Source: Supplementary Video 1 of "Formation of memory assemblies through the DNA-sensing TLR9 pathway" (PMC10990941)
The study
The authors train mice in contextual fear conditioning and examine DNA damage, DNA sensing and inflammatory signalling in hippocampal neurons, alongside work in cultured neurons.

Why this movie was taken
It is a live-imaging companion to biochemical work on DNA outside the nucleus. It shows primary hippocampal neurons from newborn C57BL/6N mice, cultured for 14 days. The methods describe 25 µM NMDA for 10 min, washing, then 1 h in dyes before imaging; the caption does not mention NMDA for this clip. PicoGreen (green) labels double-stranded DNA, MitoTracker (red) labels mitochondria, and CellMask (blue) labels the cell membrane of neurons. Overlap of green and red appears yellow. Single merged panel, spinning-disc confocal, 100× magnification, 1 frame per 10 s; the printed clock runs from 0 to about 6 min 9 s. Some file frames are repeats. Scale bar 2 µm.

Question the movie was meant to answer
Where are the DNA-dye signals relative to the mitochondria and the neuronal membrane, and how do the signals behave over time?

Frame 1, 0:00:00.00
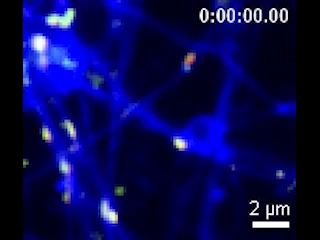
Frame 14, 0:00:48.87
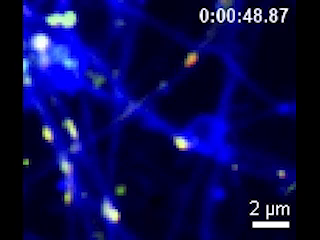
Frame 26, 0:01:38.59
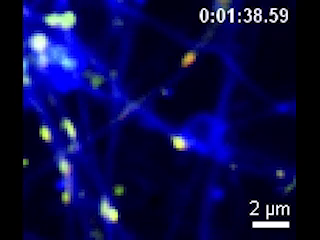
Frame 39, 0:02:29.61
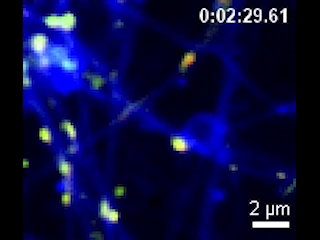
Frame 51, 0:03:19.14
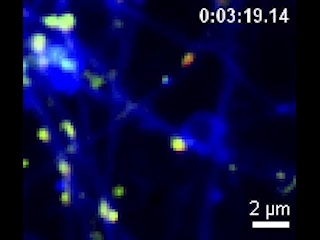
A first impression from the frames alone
A PicoGreen and CellMask body patrols a stretch of about 3 µm and repeatedly returns to the same mitochondrion. Seen: the small body is at the mitochondrion at 0:00, again by about 0:29-0:40, at 2:29-2:38, 4:31, 5:49 and 6:08, with excursions of 1.5-3 µm between. It stays on one side of the mitochondrion except at contact, does not clearly pass the crossing, and often strays off the neurite axis. Known: bidirectional motors can shuttle endolysosomes, and tethered particles jitter within a fixed radius. Inference: repeated return without net travel suggests a tether, a mobile protrusion tip or recurrent organelle contact. A DNA-dye-bearing endolysosome that repeatedly inspects one mitochondrion would bear directly on where DNA outside the nucleus goes. Each ten-second gap leaves identity between frames assumed.

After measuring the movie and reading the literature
Confined speck meets mitochondrion no more than chance
One small dye-stained speck wanders back and forth for six minutes along about three micrometres of a thin nerve-cell branch, and it meets the mitochondrion at one end no more often than aimless wandering within that stretch would predict.

What could not be tested comes first: this is one particle in one clip, without depth information, a cytosolic marker or a second live movie. Where it sits and what it is remain open.

The first reader saw something real. On a thin neurite between a mitochondrion and a crossing, one bright CellMask-stained body is present at 38 of 38 distinct time points. It travels 30 µm in total yet ends 0.8 µm from its start, and its mean squared displacement levels off. It stays within 3.3 µm, where a free walk with the same steps would spread over about 7.5 µm (P = 0.0008). Confinement is secure.

Inspection of the mitochondrion is not supported. The mitochondrion lies at one end of the range. A random walk reflected at both ends makes as many visits: in blue 5 observed against a median of 5, in green 6 against 5. It spends longer there than the body does (10 time points against 5 and 7). Other windows along the track are visited as often. The longest stop is mid-neurite. Strong stickiness would probably have been detected (68-89% power), weak stickiness would not (18%), and the walls of the null were taken from the track itself.

Where the body lies is uncertain. In blue it strays more than 0.3 µm from the midline at 15 of 34 positions, to both sides, while the neurite further away barely moves. But in green the 8 of 31 stray positions are all on one side, and the offsets approach the optical limit. A particle on the surface or side is my leading reading at 45%; a vesicle inside is close behind at 40%.

Two features affect how the movie is read. Blue and green separate by up to 0.84 µm in single frames, mostly while the body moves, whereas red and green coincide. Sequential capture explains this best, so the DNA and membrane spots are probably one body. And the body carries red in a ratio like most static yellow bodies, so mitochondrial material or bleed-through is not excluded.

The paper reports a mobile extranuclear DNA fragment passing by mitochondria and calls such signals cytosolic; Figure 1f shows an advancing spot. I found no analysis of confinement or contact. The nearest precedent, PMC8275823, describes glial vesicles on neurites that stop and go, return to the same sites, and when tethered wander 1.8 ± 1.1 µm. What is left as new is a single DNA-dye-positive example whose compartment needs testing with DNase in the medium and a cytosolic label.

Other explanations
1. Endolysosome or other vesicle inside the neurite, shuttled by motors or hemmed in between the mitochondrion and the crossing: 40%. For: the range ends at both landmarks; green strays to one side only, 8 of 31, and offsets are close to the optical width of ~0.6 µm; pausing of dendritic lysosomes is known (PMC6669925). Against: blue strays to both sides (6 and 9 of 34) with little displacement of the neurite.
2. Protrusion tip: 10%. For: MSD plateau, off-axis positions. Against: elongated cloud (0.88 µm along, 0.29 across); no stalk seen, though a thin one might be unresolved. A tethered surface particle is counted in the leading reading; its elongated cloud also argues against a simple isotropic tether.
3. Targeted recurrent contact or inspection of the mitochondrion: 5%. Against: checks. For: early dwell; limited power for weak attraction.
4. Several particles: 5%. For: steps up to 2.4 µm per 10 s make linking assumed. Against: exactly one bright blue body at 38 of 38 time points and no other mobile body.
5. Drift or repeated frames as cause of motion: <2%.
These overlap (3 may act on any carrier). Dye identity is separate: the body's R/G of 0.74 resembles most static yellow bodies (0.57-0.88; the visited mitochondrion is 1.25), so mitochondrial material, bleed-through and autofluorescence remain possible.

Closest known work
Nearest: PMC8275823 (opened in passages), astrocyte large extracellular vesicles on cultured neurons. Same: stop-and-go, back-and-forth motion; vesicles "repeatedly localized at the same sites"; tethered vesicles with a mean radial displacement of 1.8 ± 1.1 µm (half of our range is 1.6 µm); speeds 0.011-0.412 µm/s (ours, from 10 s steps, median 0.07, max 0.24). Different: vesicles were added by optical tweezers; no DNA dye or mitochondrial comparison in the passages read. Left as new: only a native, PicoGreen-positive example with a chance test against a mitochondrion.
PMC6669925 (opened in passages): dendritic lysosomes move bidirectionally and stall at actin patches; inside the shaft and LAMP1-identified.
PMC7985376 (opened in passages): mitochondria-lysosome contacts lasting ~88 s on average; here most contacts last a single time point.
PMC9640553, PMC11970507 (abstracts only): stressed mtDNA goes to endosomes or a recycling organelle.
PMC10243901, PMC11710774 (abstracts only): microglial vesicles move on the neuronal surface.

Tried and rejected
Drift and repeats as the source of motion: rejected; ~2.5 px x values from registration in a check ignored because static bodies do not show them. Free diffusion: rejected by range. Attraction to the mitochondrion: not supported in blue or green, with measured power. Two-sided straying as proof of a surface location: downgraded after the green channel proved one-sided; correcting green by the offset in the pause left 7 against 1. Fixed channel misregistration as the whole explanation of the blue-green gap: unlikely, since it nearly vanishes in the pause. Neurite swinging with the body: little, but not zero. Effect of visits on the mitochondrion: overlap, dimming and focus not separable, no claim. Crosstalk versus simultaneous red/green capture: not resolvable in a merged compressed file.

